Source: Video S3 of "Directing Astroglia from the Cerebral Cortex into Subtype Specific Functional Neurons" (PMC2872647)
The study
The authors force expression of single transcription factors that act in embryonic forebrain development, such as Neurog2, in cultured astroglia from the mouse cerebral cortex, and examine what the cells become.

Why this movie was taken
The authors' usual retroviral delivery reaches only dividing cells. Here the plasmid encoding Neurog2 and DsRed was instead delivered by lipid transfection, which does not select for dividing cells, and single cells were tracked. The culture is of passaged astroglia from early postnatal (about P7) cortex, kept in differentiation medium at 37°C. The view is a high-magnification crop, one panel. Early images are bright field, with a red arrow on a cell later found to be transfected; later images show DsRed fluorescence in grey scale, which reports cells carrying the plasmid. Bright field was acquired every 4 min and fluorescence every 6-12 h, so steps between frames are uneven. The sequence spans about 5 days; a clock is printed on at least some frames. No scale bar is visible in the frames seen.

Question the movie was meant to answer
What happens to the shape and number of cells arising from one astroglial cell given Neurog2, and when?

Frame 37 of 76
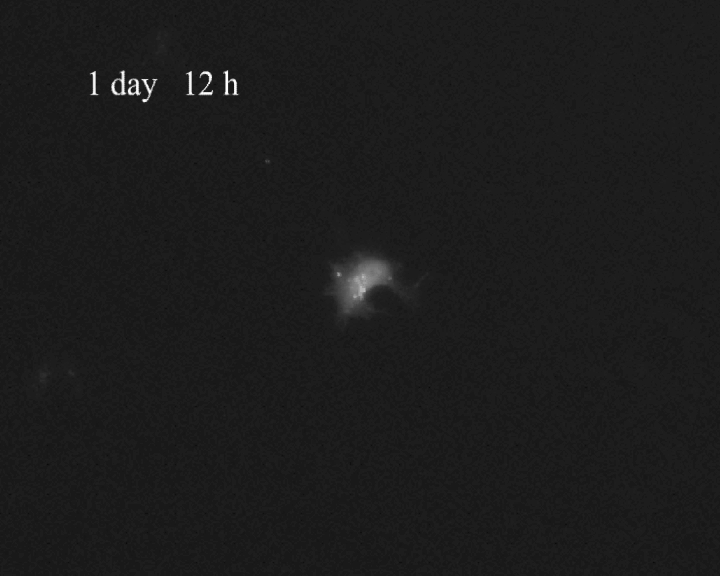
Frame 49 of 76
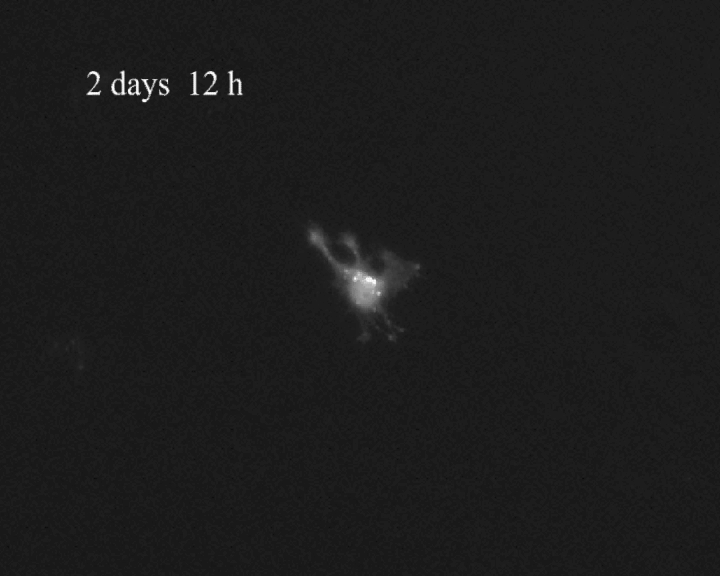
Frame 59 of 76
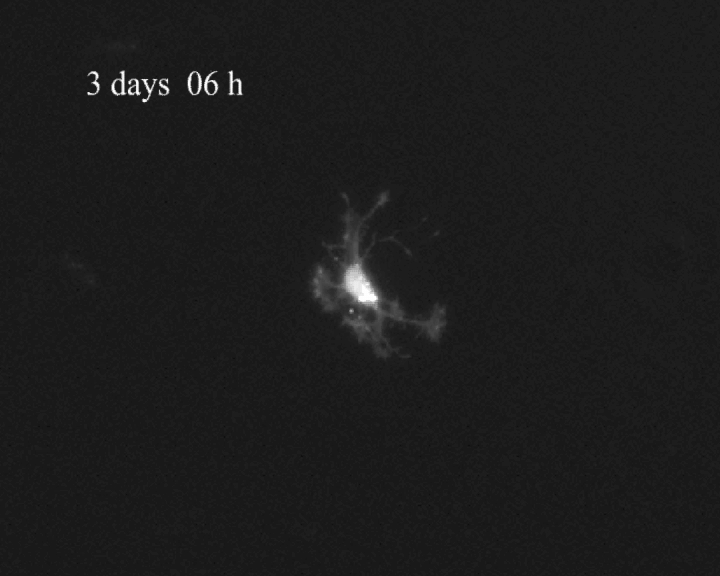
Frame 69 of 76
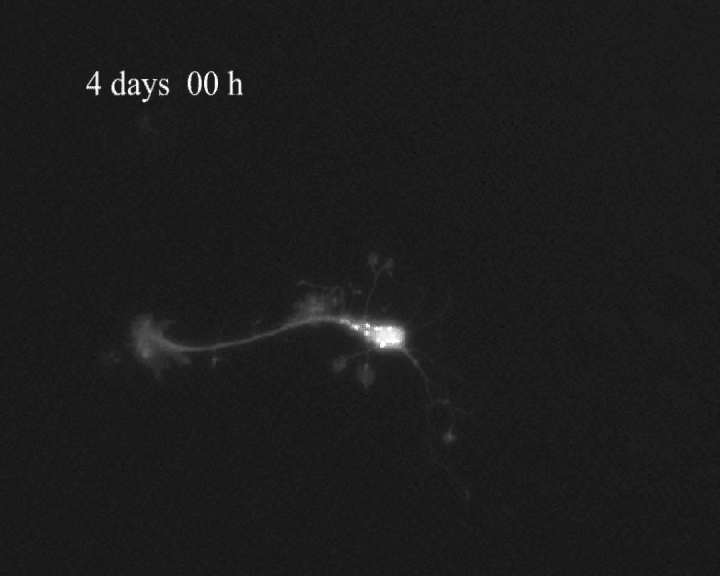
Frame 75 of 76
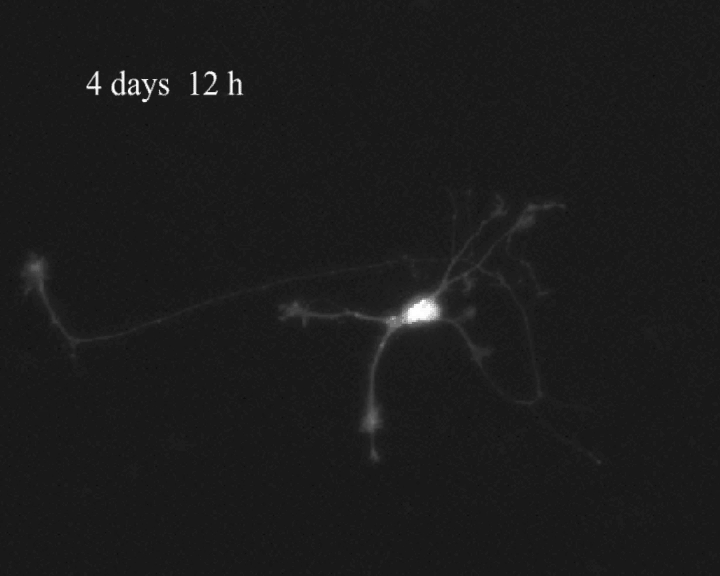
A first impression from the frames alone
The soma may have travelled past one of its own anchored growth cones, stretching a neurite behind it. Seen: at 102 h one neurite leaves the pole opposite the trunk, kinks sharply and ends in a growth cone a short way beyond the kink. At 108 h the hair-thin process seems to arise among branches on that same side, doubles back past the soma, and ends far on the other side with a similar kink, a similar short last segment and a growth cone. The faint field spots used earlier as landmarks are no longer recognisable at 102-108 h. Inference: the kink and growth cone may have stayed stuck to the substrate or to unlabelled glia while the soma moved many body lengths beyond them, drawing the neurite out thin. The process would then be towed, not newly grown, and this would be a migratory step late in conversion. Against it: the move would be large for 6 h, the view is re-centred, and the true origin of the process is unclear.

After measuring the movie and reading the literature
Towing of the long neurite not supported
In one glial cell turning into a neuron, the cell body shifted about four body lengths in one 6 h step and a very long thin process appeared by the next image; the images do not fit the idea that this process was stretched from a growth cone that stayed still, but how it formed was not seen.

The deciding test, dish coordinates for the 108 h image, could not be completed, so how the long process formed is not shown. Everything below concerns one cell and two images 6 h apart.

The shapes are as reported. At 102 h a neurite leaves the pole opposite the trunk, bends and ends in a growth cone; at 108 h a hair-thin process ends 392 px from the soma with a similar bend and last segment.

Re-centring of each image hides dish motion, but three out-of-focus rings and the sensor pattern stay with the camera. They replace held-out crops within 1-2 px (8 of 8) and also place the 102 h crop. The soma moved 7-74 px in each of 11 six-hour steps up to 96 h, then 177 px, about four soma lengths, by 102 h. A faint reference spot moved 37-55 px over 12-18 h, so tens of pixels are uncertain, but the cell clearly travels.

Strict towing does not fit. With a stationary growth cone the soma would have moved about 467 px and the rings would lie inside the 108 h image. The best ring score there is 0.17, against 0.46-0.67 for rings injected at half and full strength. Sensor-pattern agreement is also below 4 of 4 held-out controls at two coarser scales, though barely separable at the finest. A stage jump at 108 h would void this. The 108 h image matches nowhere in the mapped field, so the cell or stage probably shifted considerably; its direction is unknown. That leaves a mixed account, part growth and part drawing out, open.

The 108 h shape suggests growth but does not prove it. By eye the process comes from the right pole, rounds a bend, and runs back over two neurites to the far left, about 830 px; the same loop is visible in Figure 5H. Nine of ten segments stand above every blank control, but the short stretch between the crossed neurites does not, and an unforced path prefers another base. A pulled process should straighten rather than loop (inference), unless its bend is anchored.

The paper prints the 108 h image, not the 102 h one, and the passages read do not discuss movement or this process. The nearest opened paper, PMC4389351, describes abrupt elongation of one process and trailing-process lengthening in embryonic cortical neurons. What remains new is small: one registered soma step and one hairpin-like process in a converted glial cell. Phase images every 4 min between 102 and 108 h would decide.

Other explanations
1. Strict towing past a stationary growth cone (about 8%). For: alike kinks and last segments; a motile soma (177 px in the previous step); a probable large shift by 108 h. Against: rings and sensor pattern absent where predicted, dimmer field, apparent hairpin. It needs a soma shift of about 467 px (computed by aligning the growth cones), 2.6 times the largest step measured. A stage jump beyond about 45-50 px, or a change in illumination at 108 h, would void this test.
2. Mixed: tip and soma both move, part of the length is drawn out (about 22%). Fits a motile cell; not separable with two images.
3. Process from another base, an upper-right branch or the former trunk side (about 15%). For: unresolved crossing and cheaper path; trunk branches point left at 102 h; a leftward window would hide the rings and dim the field. Against: the visible loop would then need a separate end.
4. Process of another cell (about 3%): no second labelled soma in view.
5. Re-centring artefact for the shape change (about 2%): arbor geometry relative to the soma changes, so it cannot explain the shapes, but it hides dish motion and was corrected only up to 102 h.

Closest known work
Nearest opened: PMC4389351 (passages), a review of cortical neuron polarization. Same: multipolar cells extend and retract processes, one abruptly elongates, and migrating neurons lengthen a trailing process that becomes the axon. Differs: embryonic neurons, not converted astroglia. Left as new: only a registered soma step and a hairpin-like long process in one Neurog2-converted astroglial cell.
PMC4231986 (opened, passages): multipolar migration review; erratic movement with axon extension, 2-4 um/h; Neurog2 induces Rnd2, needed for the multipolar-bipolar transition. Differs: in vivo or slice.
PMC4509553 (opened, keyword search): Neurog2/Ascl1 astrocyte conversion; no match for time-lapse or migration terms.
PMC4624864 (not opened, abstract): growth-cone traction in growing axons.
PMC11790904 (not opened, abstract): leading-process extension raises membrane tension and triggers soma translocation.
No search returned a towed neurite in a glia-derived neuron; seven searches were made, so absence is weak evidence.

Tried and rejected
Fine-scale sensor-pattern correlation alone: an upsampling lattice (about 68 px repeat) gives false peaks and Fourier notching did not remove it. A first shift for 102 h (70,-78) was a lattice alias, replaced by (136,-243). Flips and rotations gave no better match. Upper-left rings were unreliable as a template. Placing 108 h anywhere: no unique peak; the best visible-ring score over all origins, 0.49 at (580,70), rests on a partial ring area and was not confirmed. The off-ridge control of a check was contaminated and was replaced by a blank control. Spot position at 96 h was contaminated by the growth cone. No bright-field frames exist in the file after the first day. Pixel size is not printed, so no micrometres are given.

